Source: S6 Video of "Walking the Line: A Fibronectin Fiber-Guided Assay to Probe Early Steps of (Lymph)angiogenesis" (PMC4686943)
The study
The authors built an in vitro assay for the early steps of blood and lymphatic vessel sprouting. Microcarrier beads covered with a confluent layer of endothelial cells are placed on manually pulled fibronectin fibers lying on a transparent silicone sheet (BSA-passivated unless otherwise stated), and cells leaving the beads are followed, with or without the growth factors VEGF-A and VEGF-C.

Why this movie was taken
It is one of the time-lapse examples used to compare how cells move after leaving a bead. The cells are human dermal lymphatic endothelial cells (LEC), unlabeled; whether a growth factor was added is not stated for this movie. Phase contrast, 10x objective, single panel, no fluorescent markers. Part of a bead is at the left edge and a fiber runs horizontally across the field. The large, faint round outline near the center is not identified. Samples were incubated for 6 h before imaging; images were taken every 10 min. The printed timer (hours:minutes) runs from 00:00 to 16:00. Scale bar 50 µm.

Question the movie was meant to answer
What do the cells at the bead do over time, and how does the position of any cell on the fiber change?

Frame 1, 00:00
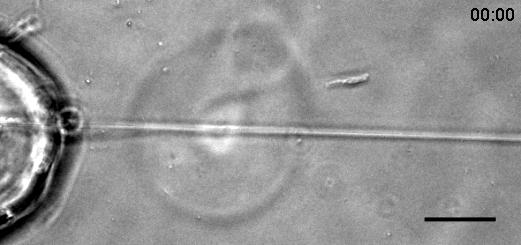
Lymphatic endothelial cells coat the bead as a stand-in for a vessel wall, and the fibronectin fiber touching it is the one adhesive path away from it, if this sheet carries the usual BSA passivation, which resists attachment. Endothelial cells generally grip fibronectin through integrins such as α5β1, push out actin-driven protrusions, and pull themselves forward by actomyosin contraction, while VE-cadherin junctions hold them to their neighbours. To leave, a cell must therefore gain traction on the fiber and either loosen those junctions or draw followers along, much as a sprout's leading cell does. A narrow fiber should restrict that movement to one dimension, so the experiment asks whether cells exit, whether they stay connected, and whether they advance steadily or turn back.

Now, six hours after seeding, no cell is evident on the fiber, which runs bare away from the bead. A rounded body about 15 µm across sits where the fiber meets the bead. Its size fits a poorly spread endothelial cell, possibly one poised to exit, but a large bleb or a dying cell would look similar; only later protrusion or spreading can tell. The bead's own refraction hides most of the monolayer, so its confluence cannot be judged here.

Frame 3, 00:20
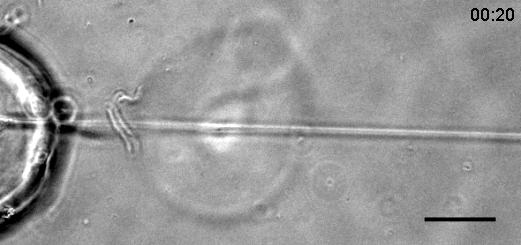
A lymphatic endothelial cell has probably begun to test the fiber. A dark, tapering process now lies along the fiber's lower side at the bead. It was barely evident at the start, appeared within ten minutes, and now reaches roughly 30 µm past the bead edge, with slower gain in the second ten minutes. That speed and shape suit an actin-driven protrusion guided by new integrin contacts on fibronectin, as opposed to a whole cell moving out. A changed shadow remains possible, because the bead itself shifted about 5 µm back from the fiber; further growth would settle this.

The rounded body stays round and travels with the bead edge, so it is attached there but is not visibly spreading. The process emerges beside it, and a flatter neighbour in the monolayer may be its source. No cell body has left the bead. The curled objects change place between frames, as drifting material would, and are not migrating cells.

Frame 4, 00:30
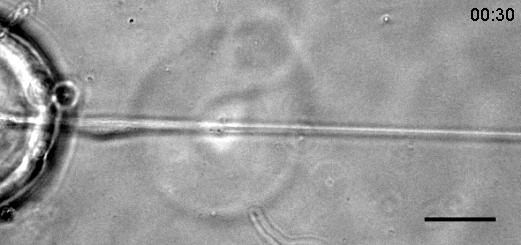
The process on the fiber is growing, which favours a lymphatic endothelial cell reaching out over a shadow cast by the bead. Ten minutes ago it was a short taper. Now it forms a continuous spindle that swells slightly about 25-30 µm beyond the bead edge and thins into the fiber roughly 50-60 µm out. Drifting material lay across the tip area earlier, so its exact speed is uncertain. The swelling may be cytoplasm entering behind an actin-driven front gripping fibronectin, or the start of a cell body moving out. No nucleus can be made out, and the bead edge hides whether the rear is still joined to the monolayer.

The rounded body now sits about 10 µm farther up the bead, off the fiber, still round and attached. The bead may have rotated, or the body may have been nudged along it. Because the process kept extending without it, it is probably not the source, which weakens the idea that it was the cell poised to exit.

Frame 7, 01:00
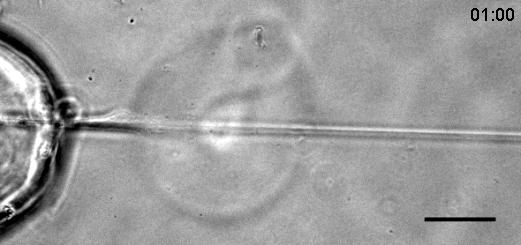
A lymphatic endothelial cell is now clearly using the fiber, probably moving cytoplasm onto it and spreading a new front. Within ten minutes the bulging spindle straightened against the fiber and became a thicker, higher-contrast band, which reached roughly 55-60 µm from the bead by 00:50. By 01:00 the band looks flatter, and a thin, ruffled sheet fans out up to about 10 µm from the fiber near its front. This resembles a lamellipodium, where branched actin pushes the membrane forward before adhesions form; a loose, retracting edge would look similar. The band still runs into the bead edge, so the cell has not detached, and no nucleus is visible.

The rounded body has returned to the fiber junction, mostly in the last ten minutes, as the bead's outline also shifted. It probably rode on a moving or turning bead. Traction from the cell could contribute, but passive drift would do the same.

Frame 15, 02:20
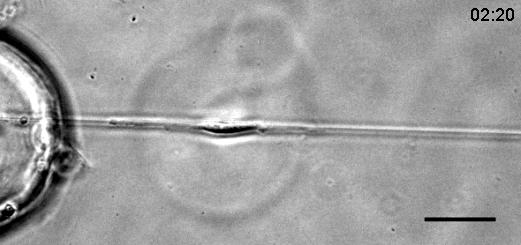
A lymphatic endothelial cell has left the bead and now rides the fiber as an elongated cell. Exit was uneven. From 01:10 to 01:50 the band near the bead lost contrast and only a faint, flat sheet remained, its edge creeping to roughly 80 µm out, as a thinly spread front gaining adhesions might. At 02:00 a dark body began to gather about 65-70 µm out, behind that front. By 02:10 it was thick and centred near 100 µm, with a long tail toward the bead, and by 02:20 it is a compact, roughly 40 µm spindle near 115 µm, its front near 140 µm.

The body thus covered some 45 µm in 20 minutes. This burst suggests actomyosin contraction pulled the probably nucleus-containing bulk forward once the rear adhesions weakened. The tail thins to a remnant about 30 µm from the bead, so its junction to the monolayer has probably been lost, although a fine tether could go unseen. No follower is evident.

The rounded body moved some 35 µm along the bead, farther than nearby surface features, so bead rotation alone no longer explains it. It now looks less round and bears a thin spike, perhaps a protrusion or debris.

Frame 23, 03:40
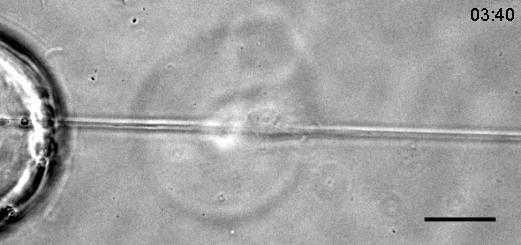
The lymphatic endothelial cell has switched from a compact, pulling spindle to a flat, spread state, and its progress has nearly stalled. The spindle's thick, strongly refracting body was still present at 02:30. By 02:50 it had given way to a granular patch centred about 140 µm from the bead, only a few micrometres short of its present position, with a thin edge ahead along the fiber. The granules probably mark perinuclear cytoplasm, and flattening would fit relaxed contraction as new integrin adhesions form. The patch extends beside the fiber, so the cell may also be gripping the sheet, though its outer edge is unclear.

The tail's visible end advanced from roughly 35 to 50 µm out by 02:50, supporting rear release; afterwards it is too faint to follow.

On the bead, the spike drifted free at 02:30, so it was probably debris. The rounded body remained outside the bead contour until 03:10, then was lost there by 03:30. Several bulges now span the fiber junction, probably monolayer cells rearranging, but no follower has emerged.

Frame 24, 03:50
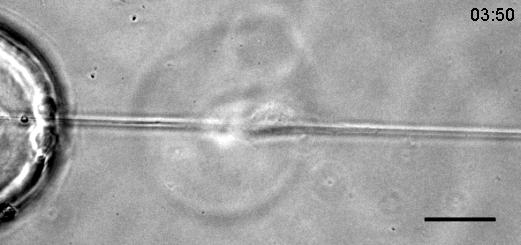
The lymphatic endothelial cell appears to be drawing its spread body together again, ending the flat, nearly stalled state after roughly an hour. In ten minutes the faint granular patch has become a better-defined, arched body roughly 35-40 µm long that bulges to one side of the fiber, with a dark band beneath it where it meets the fiber. Greater thickness would bend more light in phase contrast, so actomyosin contraction gathering perinuclear cytoplasm is the likely cause, although a small focus change could add contrast. The body's centre lies only about 5 µm farther from the bead, so this is a change of shape more than a step forward. It could precede another pull along the fiber, or a partial loss of grip.

On the bead, the bulges beside the fiber shift by about 5 µm and change outline, from monolayer rearrangement or slight bead rotation. No follower has moved onto the fiber, so the escaped cell still looks solitary.

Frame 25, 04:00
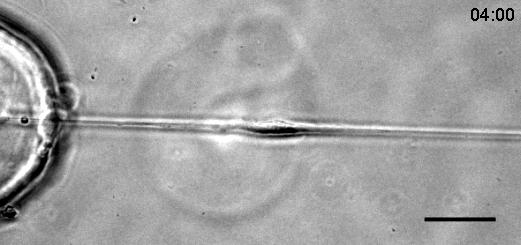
The lymphatic endothelial cell has finished gathering itself and is again a compact spindle gripping the fiber. Within ten minutes the arched, granular bulge beside the fiber was drawn in, leaving a thick, strongly refracting body about 40 µm long and closely aligned with it. This supports actomyosin contraction over a small focus change, and argues against a loss of grip. The body's centre stays about 150 µm from the bead, so the cell has changed shape without stepping forward. It now resembles its state at 02:20, suggesting alternation between spread and contracted phases, though one cycle does not establish a rhythm.

On the bead, a rounded body about 15-20 µm across now protrudes just beside the fiber, where a bulge lay inside the contour. It may be that bulge rounding up, or the body lost at 03:30 returning as the bead turns; a neighbouring bulge apparently shifts the same way along the bead, which favours some rotation. It has not entered the fiber, so the escaped cell remains alone.

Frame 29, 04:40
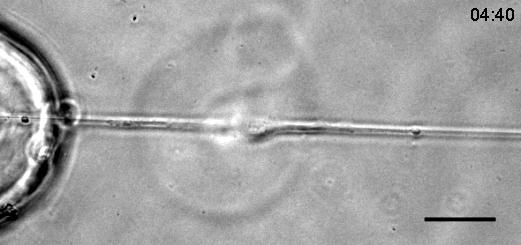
The escaped lymphatic endothelial cell has left its compact state and is stretching along the fiber in both directions, a second switch from contracted to spread. Its body stays thick near 150 µm through 04:20 while a granular extension appears ahead, reaching about 200 µm from the bead. The body then thins, and by 04:40 it is a flat, kinked band running from about 125 to 185 µm, with its granular, probably perinuclear part at the inner kink, near 130-135 µm. Actin-driven protrusions at both ends, with new integrin adhesions, would draw cytoplasm out this way. The bulk has also shifted some 15 µm toward the bead, so the spread is not evenly balanced.

Toward the bead, a faint granular mark about 75-80 µm out becomes a longer dark line, then a patch 35-70 µm out by 04:40. This suggests a rear-directed process whose tension may be drawing the body inward, although its link to the cell is now unclear. A small dot at 250 µm could be the front tip or debris.

The bead's rounded body slid about 12 µm to the fiber after 04:30, and a neighbouring bulge shifted similarly, favouring bead rotation over crawling. No follower has clearly emerged.

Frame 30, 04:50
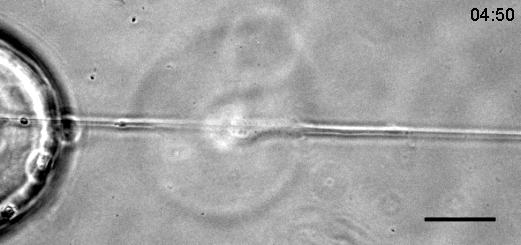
The escaped lymphatic endothelial cell is stretched between two ends while its bulk slides back toward the bead. Its granular, probably perinuclear patch now lies near 120 µm, about 10-15 µm closer than ten minutes ago and roughly 30 µm closer than the compact body at 04:20, although the bright centre of the unidentified outline overlaps it and hides its exact edge. The stretch ahead has meanwhile gained a stronger dark band and bright margin, traceable to about 230 µm from the bead. That front is probably adding integrin adhesions on fibronectin, but it is not yet pulling the body outward; tension toward the bead seems to outweigh it. The dot on the fiber at roughly 240-250 µm has gone, so it was probably debris.

Toward the bead, the 35-70 µm granular patch has shrunk to a compact granule about 35-40 µm out. Its near end gained no ground, so the body's shift was not led by further rear extension. A rear process may have thinned or retracted, or left a fragment behind.

The rounded body slid another 11 µm along the bead and across the fiber, while its neighbour moved about half as far. Bead rotation may therefore be only part of its motion, but it sent nothing visible onto the fiber.

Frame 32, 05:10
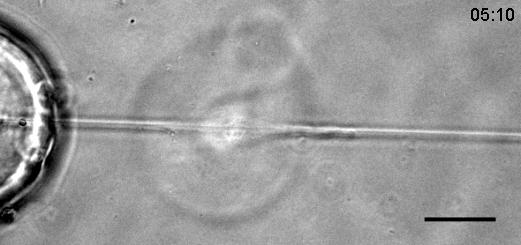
The escaped lymphatic endothelial cell is pulling both ends inward, so the outward stretch of its front did not become a lasting advance. At 05:00 the front still held a thin dark band ending in a small knot about 220 µm from the bead. By 05:10 the outermost stretch had lost its contrast, and the visible dark band ended near 200 µm. The granular, probably perinuclear patch stayed near 120-125 µm, so the front shortened toward a body that was already drawn back. Failed front adhesions and actomyosin contraction would explain this, although a slight focus change may hide a thin front.

Toward the bead, the granule crept from about 35-40 to 45 µm out, then a similar mark lay near 75 µm, ending a faint dark line. If they are the same, this is probably a tail tip still joined to the cell and now retracting, so both ends are releasing while the bulk holds its place.

The bead's rounded body moved back across the fiber to the side it came from and lost its sharp outline, having flattened, turned with the bead or left focus. No follower emerged.

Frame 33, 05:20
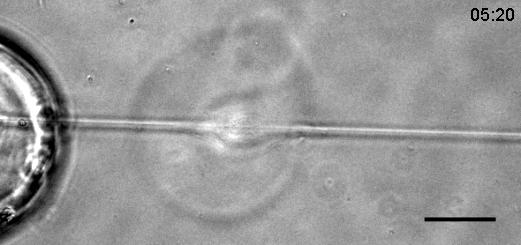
The escaped lymphatic endothelial cell is holding the position it fell back to over the past half hour, and its flat body now bulges clearly to one side of the fiber. The granular, probably perinuclear patch remains near 120-125 µm from the bead, where it has lain since 04:50, while a curved margin stands out beneath it between roughly 105 and 145 µm. No new step has been taken in these ten minutes; the retreat of about 30 µm came with the stretching after 04:20. Weak grip along the middle of the body, with both ends still attached, would let it sag off the fiber this way.

The dark band on the outer stretch has nearly gone and the tail granule is no longer distinct, as continued withdrawal of both ends would produce. The focus changed at this point, because fixed debris also lost its dark contrast, so a thin front or tail could persist unseen. The bright centre of the unidentified round outline also overlaps the body and makes its true extent uncertain.

On the bead, surface bulges moved about 10-15 µm across the fiber together with a shift in the bead's contour, favouring whole-bead motion over crawling. No follower has come onto the fiber.

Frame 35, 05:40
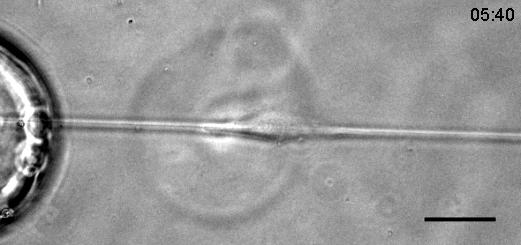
The escaped lymphatic endothelial cell is moving outward again and regathering its body, which ends the retreat of the past hour. The curved bulge first became a fan-shaped, granular body near 135-140 µm from the bead at 05:30. By 05:40 it is a domed spindle about 40 µm long, centred near 150 µm, with a dark band where it meets the fiber. The bulk has thus recovered almost 30 µm in 20 minutes, and its outer end barely advanced. This suggests actomyosin contraction drew cytoplasm toward outer adhesions that had kept their hold, without a new front step. The bright patch left behind is the centre of the unidentified outline, and the cell no longer covers it. Net, the cell is back where it was at 04:00, after one full excursion inward and out.

On the bead, two bodies about 15-20 µm across look rounder, one sliding about 8 µm to the fiber. Both may be loosely attached or rounding monolayer cells, though the bead also retreated about 5 µm. Neither has sent a process onto the fiber.

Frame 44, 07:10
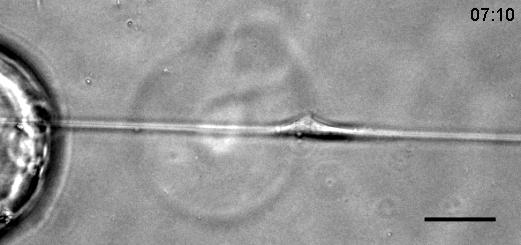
The escaped lymphatic endothelial cell has stepped outward again and then completed another spread-and-gather cycle with little further gain. The advance came early: by 06:00 the domed body, centred near 150 µm from the bead, had become a compact, fiber-aligned mass near 180 µm. A tail still ran back to about 105 µm and thickened at 06:10-06:20, making the cell roughly 100 µm long or more, probably as cytoplasm spread toward rear adhesions that still held.

By 06:40 that tail was gone and the body was a flat, granular patch near 180 µm, with a thin band ahead. It then domed up by 07:00 and tightened into a peaked spindle by 07:10, near 180-190 µm. Rear release followed by actomyosin gathering would fit. Compact phases have now recurred at uneven intervals, supporting repeated alternation but not a strict rhythm, and only some bring net movement.

On the bead, the rounded body at the fiber shifted to one side and became less distinct, by crawling or bead rotation. No follower has emerged.

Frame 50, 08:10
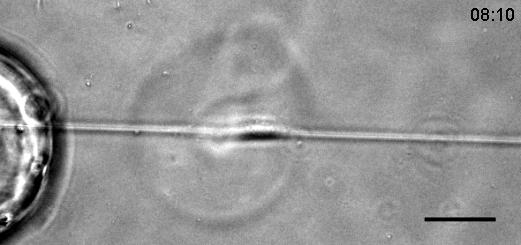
The escaped lymphatic endothelial cell has reversed, and this time its whole length now sits closer to the bead. The front failed first: at 07:20 a thin band reached about 240 µm from the bead, but it shortened to a knobbed end near 220 µm, then 195 µm, and was gone by 07:50. Meanwhile the body flattened into a granular patch that stayed near 170-180 µm. A thick, dark edge appeared on its bead side around 160 µm at 08:00, and by 08:10 a compact spindle was centred near 145 µm.

Loss of front adhesions, new grip on the bead side and actomyosin contraction would explain this order. The vacated site is empty, whereas in the retreat of 04:30-05:20 an outer band stayed on the fiber and the body later returned toward it. The cell has probably switched front and rear, with no visible neighbour to prompt it.

On the bead, a rounded body slid about 13 µm off the fiber line after 08:00 while a lower granule barely moved, which favours local cell movement over rotation. No follower has emerged.

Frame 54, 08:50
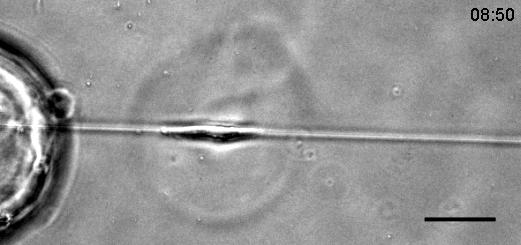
The escaped lymphatic endothelial cell keeps travelling back toward the bead, so the reversal has become sustained movement. Its bulk moved from about 145 µm out to roughly 130 µm by 08:20, when a bright tip appeared ahead on the bead side, about 90 µm out. At 08:30-08:40 the body bulged off the fiber while moving inward, then by 08:50 it realigned as a sharp spindle about 70 µm long, centred near 110-115 µm with its leading end near 75 µm. A new bead-side front probably gripped fibronectin, and actomyosin tension then drew the sagging body back onto the line between its end adhesions.

On the bead, a second rounded body, about 18 µm across, protruded beside the first within ten minutes of 08:20. By 08:50 only the outer one is distinct, just off the fiber. Bleb formation, division or a neighbour rolling outward could explain the pair. It shows no process on the fiber, and the two cells remain apart.

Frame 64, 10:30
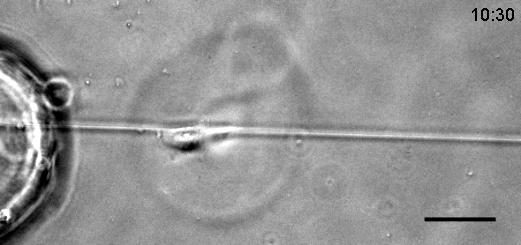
The escaped lymphatic endothelial cell now shuttles its bulk back and forth while its outer end gradually lets go. By 09:10 it had lengthened in both directions, spanning from about 55 to 160 µm from the bead. The thickest part then surged outward to roughly 130 µm by 09:20, returned to about 95 µm by 09:40-10:00, thickened again near 120 µm at 10:10, and now lies near 85-90 µm, a net inward shift of only about 20 µm since 08:50. The outer end withdrew from about 150 µm at 09:20-09:40 to roughly 115 µm now, whereas the bead-side end stayed within about 55-70 µm, so the cell has shortened to around 50 µm.

Adhesions probably held at both ends at first, and actomyosin contraction drew cytoplasm toward whichever gripped better, so no stable front formed. The unequal retreat of the ends suggests that the bead-side adhesions are the stronger pair. The body now sags off the fiber with a tapering tail outward, as in earlier arched phases, which suggests its middle has lost grip.

On the bead, the rounded body is now a sharply outlined sphere and has moved about 7 µm farther from the fiber. It did not divide or spread, so rounding from weak attachment or damage seems likelier than readiness to exit. No follower has emerged.

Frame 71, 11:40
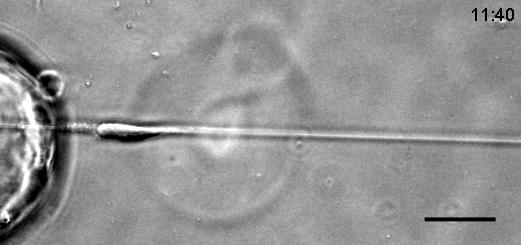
The escaped lymphatic endothelial cell has turned its shuttling into a large move toward the bead. The bulk first swung outward to about 95 µm by 10:40. At 11:00 a slender process reached back to within roughly 25-30 µm of the bead while the body stayed near 90 µm. That process did not hold: its tip lay near 38 µm at 11:10, and by 11:20 it had shrunk to a small speck near 44 µm while the body spread into a granular fan. The body then sagged off the fiber near 60 µm at 11:30 and by 11:40 was a tight, blunt-ended spindle centred near 45 µm.

That is some 40 µm in 20 minutes, faster than typical endothelial crawling. Actomyosin contraction pulling on bead-side adhesions as outward ones slipped would explain the burst; the long outward taper suggests a trailing rear. The stretch of fiber ahead is granular right up to the bead's dark rim, so a thin front may already have reached the bead, although the rim hides any contact.

The rounded sphere moved about 7 µm farther from the fiber, partly with the bead's shift. No follower has emerged.

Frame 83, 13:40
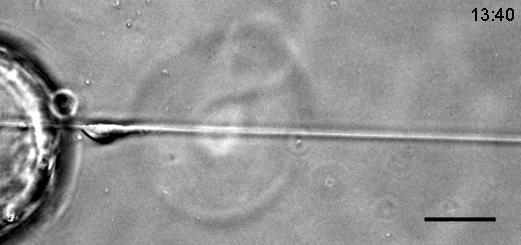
The escaped lymphatic endothelial cell has come back to the bead, lingered, then drawn its bead-side end off again without visibly rejoining the monolayer. By 11:50 it flattened into a faint fan reaching off the fiber, with a small knob ahead about 12 µm from the bead, and it stayed flat through 12:10. By 12:20 it had gathered into a sharp spindle centred about 20-25 µm out, its tip at the bead edge. This supports the idea that the granular stretch at 11:40 was a thin front, with actomyosin contraction then pulling the body over it.

The cell kept that contact through about 13:10, while its outer end extended from about 42 to 60 µm and its bulk shifted outward to roughly 30-35 µm. At 13:30 it spread briefly into a broad, granular sheet on both sides of the fiber. By 13:40 it is thick again, its bulk near 25 µm and its bead-side end blunt, with a bare gap of about 10 µm or less. Contact may have formed weak VE-cadherin junctions or triggered repolarisation, as contact inhibition does elsewhere, but the bead's refraction hides the junction.

The sphere moved about 12 µm back toward the fiber, mostly by 12:20, staying round. No follower has emerged.

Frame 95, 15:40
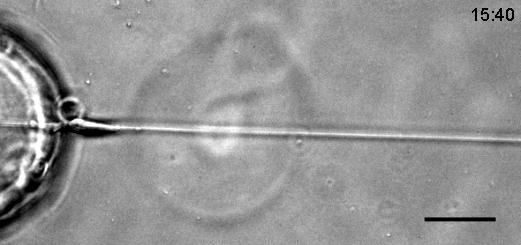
The escaped lymphatic endothelial cell has not left the bead again: its pull-away failed, and it now sits against the bead surface. By 14:00 its bead-side end had already reached back to the bead, while a ruffled sheet rose off the fiber about 33 µm out. By 14:20 that end had flattened into a granular fan as cytoplasm gathered outward, to about 50 µm with a knobbed tip near 70 µm. From 14:30 the cell again ran from the bead outward, and by 15:00 its outer end had retracted to about 40 µm. It is now a tapered spindle with its bulk about 15-25 µm out. Bead-side adhesions probably outlasted outer ones, letting actomyosin contraction draw it in; a restored junction is possible but hidden.

The sphere moved about 7 µm toward the fiber between 14:20 and 14:30, as the cell reached back. The cell may have tugged it, but the sphere had made similar steps away from and toward the fiber at 14:00-14:20 without visible contact, and it drifted back several micrometres by 15:40, so loose attachment to the bead explains its motion as well. It remains round, and no follower has emerged.

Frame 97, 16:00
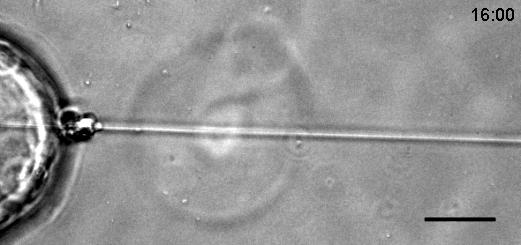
The escaped lymphatic endothelial cell has abruptly lost its spread shape and collapsed into a blebbing mass beside the bead. At 15:50 it was still a smooth spindle, slightly longer outward. Ten minutes later its taper is gone, leaving a lobed, strongly refracting cluster about 25-30 µm long with a small bleb at its outer end. Loss of integrin adhesions with strong actomyosin contraction, detaching membrane from cortex, would produce this. Apoptosis is the leading guess. Mitotic rounding is possible but usually gives a smoother sphere, and contraction with reversible blebbing also remains open; with no later frames, fate cannot be settled.

The sphere shifted about 6 µm toward the fiber and now touches or overlaps the mass, remaining distinct.

Over 16 h, one cell left, shuttled unevenly to body positions near 180-190 µm, and returned. No follower emerged, so this movie shows solitary, reversible movement without a connected sprout.

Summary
Lymphatic endothelial cells coat the bead like a vessel wall, and the fibronectin fiber offers a one-dimensional adhesive path away. A cell probably moves by pushing out actin-driven protrusions, gripping through integrins and contracting its actomyosin; none of these molecules is labelled here. One cell sent a process onto the fiber from about 00:10 and was a separate-looking spindle by 02:20. It then alternated between flat, spread and compact, contracted shapes at uneven intervals, often with little net movement. Its body reached about 150 µm by 04:00, fell back to about 120 µm by 04:50, returned by 05:40, and lay near 180-190 µm from 06:00 to 07:10. Its outer front withdrew from 07:20, and the body moved back toward the bead by 08:10. From 09:10 it shuttled its bulk while its outer end let go, then moved quickly from 11:20 and reached the bead by about 12:20. A pull-away near 13:40 failed. Between 15:50 and 16:00 it collapsed into a blebbing mass, perhaps dying. A rounded body at the bead moved or turned with its surface but never spread onto the fiber. No follower emerged.

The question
The movie answers the question partly. For the fiber cell the answer is fairly clear: it left, moved out unevenly with one temporary retreat, reversed and returned. Key frames are 00:00 (bare fiber), 02:20 (exit), 04:50 and 05:40 (retreat and recovery), 07:10 (near its farthest body position), 08:10 and 08:50 (return), 12:20 (back at the bead) and 16:00 (collapse). Its position is less certain in flat phases such as 03:40 and 05:10, when faint edges and the round outline obscure it; a lasting focus change at about 05:10-05:20 adds to this. The bead's cells are poorly resolved: bulges and rounded bodies shift, but refraction and bead motion hide their junctions. One cell with unstated growth factor treatment cannot show a VEGF effect.

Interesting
1. The cell repeatedly spread and gathered, often without stepping (03:40-04:00, 06:40-07:10), and its bulk could slide inward while its front extended outward (04:40-04:50). Contraction and adhesion turnover may be poorly coupled to direction. I am fairly sure of the shape changes, although focus drift may exaggerate them. Image labelled actin and paxillin, with and without mild ROCK inhibition.

2. The outer front withdrew before the body reversed (07:20-08:10), with no visible neighbour. Breast cancer cells on short fibronectin lanes reverse after their front meets the lane end, compacting and then repolarising (PMC7153896); here no fiber end is visible. Polarity may switch internally once front adhesions fail, or the fiber may change locally. I am confident of the order, less so of the cause. Follow Rac and RhoA reporters on fibers whose fibronectin density and tension are mapped.

3. The cell collapsed within ten minutes beside the bead and the rounded body. This could be apoptosis, perhaps after lost adhesion, or reversible blebbing; contact may be coincidental. In a longer lymphatic endothelial recording from the same study (S1 Video), a similarly abrupt collapse on the fiber left a compact body still present hours later, which leans toward death. Confidence remains moderate. Use annexin V and caspase reporters, VE-cadherin labelling and longer imaging, comparing returning cells with those that stay away.

